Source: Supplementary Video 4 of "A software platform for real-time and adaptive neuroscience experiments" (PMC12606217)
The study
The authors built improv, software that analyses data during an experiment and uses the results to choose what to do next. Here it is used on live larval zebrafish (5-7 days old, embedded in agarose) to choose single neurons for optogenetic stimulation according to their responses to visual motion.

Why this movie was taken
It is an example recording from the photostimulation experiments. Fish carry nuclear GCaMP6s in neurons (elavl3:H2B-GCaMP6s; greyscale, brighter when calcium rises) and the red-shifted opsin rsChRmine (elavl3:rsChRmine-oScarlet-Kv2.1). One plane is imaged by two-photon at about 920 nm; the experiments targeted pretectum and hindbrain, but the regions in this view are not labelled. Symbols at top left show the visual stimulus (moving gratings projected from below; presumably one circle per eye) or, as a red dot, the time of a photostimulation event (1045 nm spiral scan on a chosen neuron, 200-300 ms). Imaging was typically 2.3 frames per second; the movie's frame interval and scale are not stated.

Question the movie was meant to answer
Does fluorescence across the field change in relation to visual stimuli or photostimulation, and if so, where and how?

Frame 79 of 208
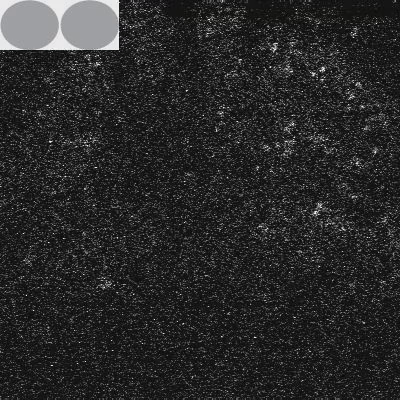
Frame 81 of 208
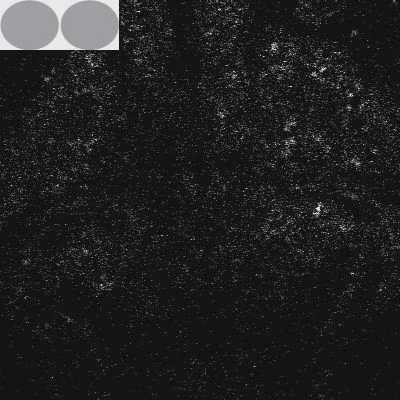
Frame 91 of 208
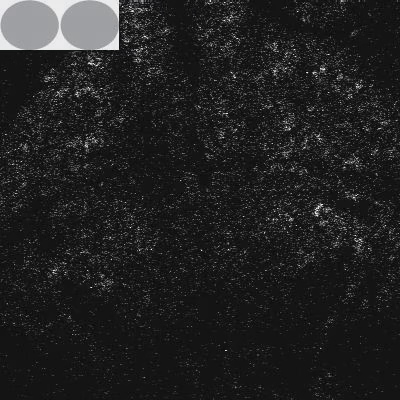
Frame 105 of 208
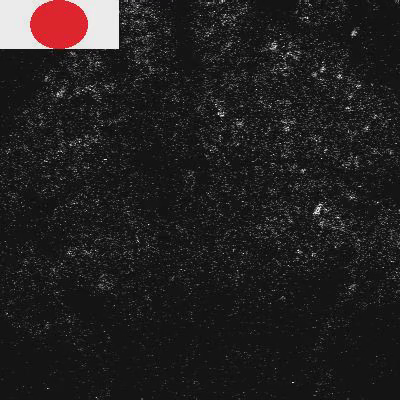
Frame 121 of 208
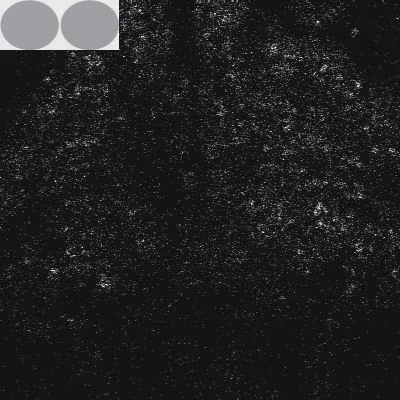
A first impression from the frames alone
The same distributed set answers four light pulses although the stray light differs greatly. Seen: after the floods at 79-80, 113-114, 140-142 and 170-172 the same patch roughly doubles (83-91, 119, 147-148, 178-179), while the flood is strong in the first trial and faint in the next three. Inference: if stray light follows power, depth or target, direct drive should vary but the response does not. Recruitment of a shared, all-or-none network could explain this. So could a stereotyped startle or swim, fish seeing fluorescence from the opsin tag, or an unchanged target with different detector leakage. No clear habituation appears across the four trials.

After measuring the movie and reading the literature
Same neurons answer four flashes, not the fifth
In one fish, four laser pulses whose leaked light differed about fifteen-fold brightened the same few scattered neurons by similar amounts, but a fifth pulse with strong leakage left most of them silent, so leaked light is a poor guide to what a pulse did.

The cause cannot be tested here: target positions, delivered power, opsin-free fish and tail records are missing. What can be checked is the observation, and it holds in 4 of the 4 pulses named.

Leaked light falls from 0.111 to 0.016, 0.010 and 0.007 (excess bright-pixel fraction), while pulses last 1.7-1.85 frames. A left-hemisphere mask, chosen without the trial being tested, rises by 6.2, 5.6, 6.3 and 5.7 grey levels; other pixels rise by 0.1-0.2. With equal windows, leave-one-out nuclei rise by 18-20 in all four (8/9, 10/10, 8/9, 5/6 nuclei), with no dependable slope on leakage. The strict set is small: 5 of 374 nuclei in at least three pulses, 0.14 expected from a brightness-matched shuffle. The looser set (12 in at least two) is not clean, as shuffles reached 12. The summed change over all nuclei does vary, so constancy belongs to this set only.

Two facts change the meaning. The movie is spliced into 30-frame excerpts, and the red dot precedes all five floods by 10-14 frames. And there is a fifth pulse, at 203-204, with strong leakage (0.060). None of the five core nuclei responds to it, and the left mask changes by -0.2. Change appears mainly on the right, but on four frames only, and its individual cells are near the false-positive count (13 against 10). It shares four nuclei with the fourth pulse, so the two sets are not wholly separate. A mirror image is suggested but not shown: a flipped visual map matches nearly as well (0.30 against 0.34).

One network answering every pulse is therefore not supported. The simplest account is repeats on one target or neighbouring targets, then another. Each excerpt opens with decay of the set its own pulse will recruit, and the paper uses five repetitions per target, 15 s apart. Leakage would then report tag fluorescence or alignment; why it drops so sharply is unexplained, since bleaching within a pulse is small. Different targets converging on shared cells, sight of emitted light, and a turn remain open.

The source paper already shows distributed, repeated and target-independent responses (Fig. 6d-f); Supplementary Figs 6 and 9 add nothing on this. Inadvertent drive with dense opsin and retinal activation by stimulation light are known. What is left as new is narrow: in this fish, leaked light does not predict the response of this set. The target log in the authors' deposit would decide whether that is merely one target repeated.

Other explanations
1. Different targets converging on a shared set, about 23%. For: 4 of 4 equal responses; nuclei on both sides; Fig. 6f trace 3 answers whichever neuron is targeted and Fig. 6d responds across blocks. Against: the left set misses the fifth pulse (0 of 5 core nuclei), so it is not universal; targets unknown. All-or-none behaviour is untested, since delivered power is unknown.
2. The fish sees emitted light, about 15%. For: lateralised set; known retinal activation by long-wavelength stimulation in mice, stronger in the nearer eye. Against: needs saturation if leakage tracks visible light; evoked maps correlate only 0.04-0.18 with the visual maps, though a flash need not resemble motion.
3. Startle, turn or swim, about 9%. No tail record, so untested. A fixed bilateral startle fits poorly with 4 of 5; a directed turn remains possible.
4. Flood, drift or splice artefact, about 3%. Signal outlasts the flood, control pixels return to baseline, no shift, pulse-free windows show the set falling (-2.5 to -5.6), not rising.

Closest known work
Nearest, opened: PMC12606217 (source). Same experiment; already reports repeatable, distributed and target-independent responders. Left as new: in 4 pulses of one movie, response of the set does not follow leaked light, and a fifth pulse misses it.
PMC5524645 (Optobow, zebrafish; passages opened): single-cell two-photon stimulation evokes downstream responses; warns that dense opsin expression can cause inadvertent stimulation. No comparison with leakage.
PMC4686123 (mouse; passages opened): retinal activation by red stimulation light; same confound, other species and one-photon light.
PMC11839093 (zebrafish lateral line; passages opened): optogenetics with brain-wide imaging; other circuit.
PMC13014349 and PMC8711009: abstracts only.

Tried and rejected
Red dot as pulse time (precedes 5 of 5 floods). Movie as continuous (spliced). Plane shift (none in x-y; small axial tilt cannot be fully excluded). Bleaching as the cause of falling floods (only pulse 3 declines modestly). My first wording that the fifth pulse 'flips sides' to a mirror image: withdrawn as a claim after a check and the 0.30 visual control in a check. Locating the target from the flood: not attempted, as the flood fills the field and carries no position.

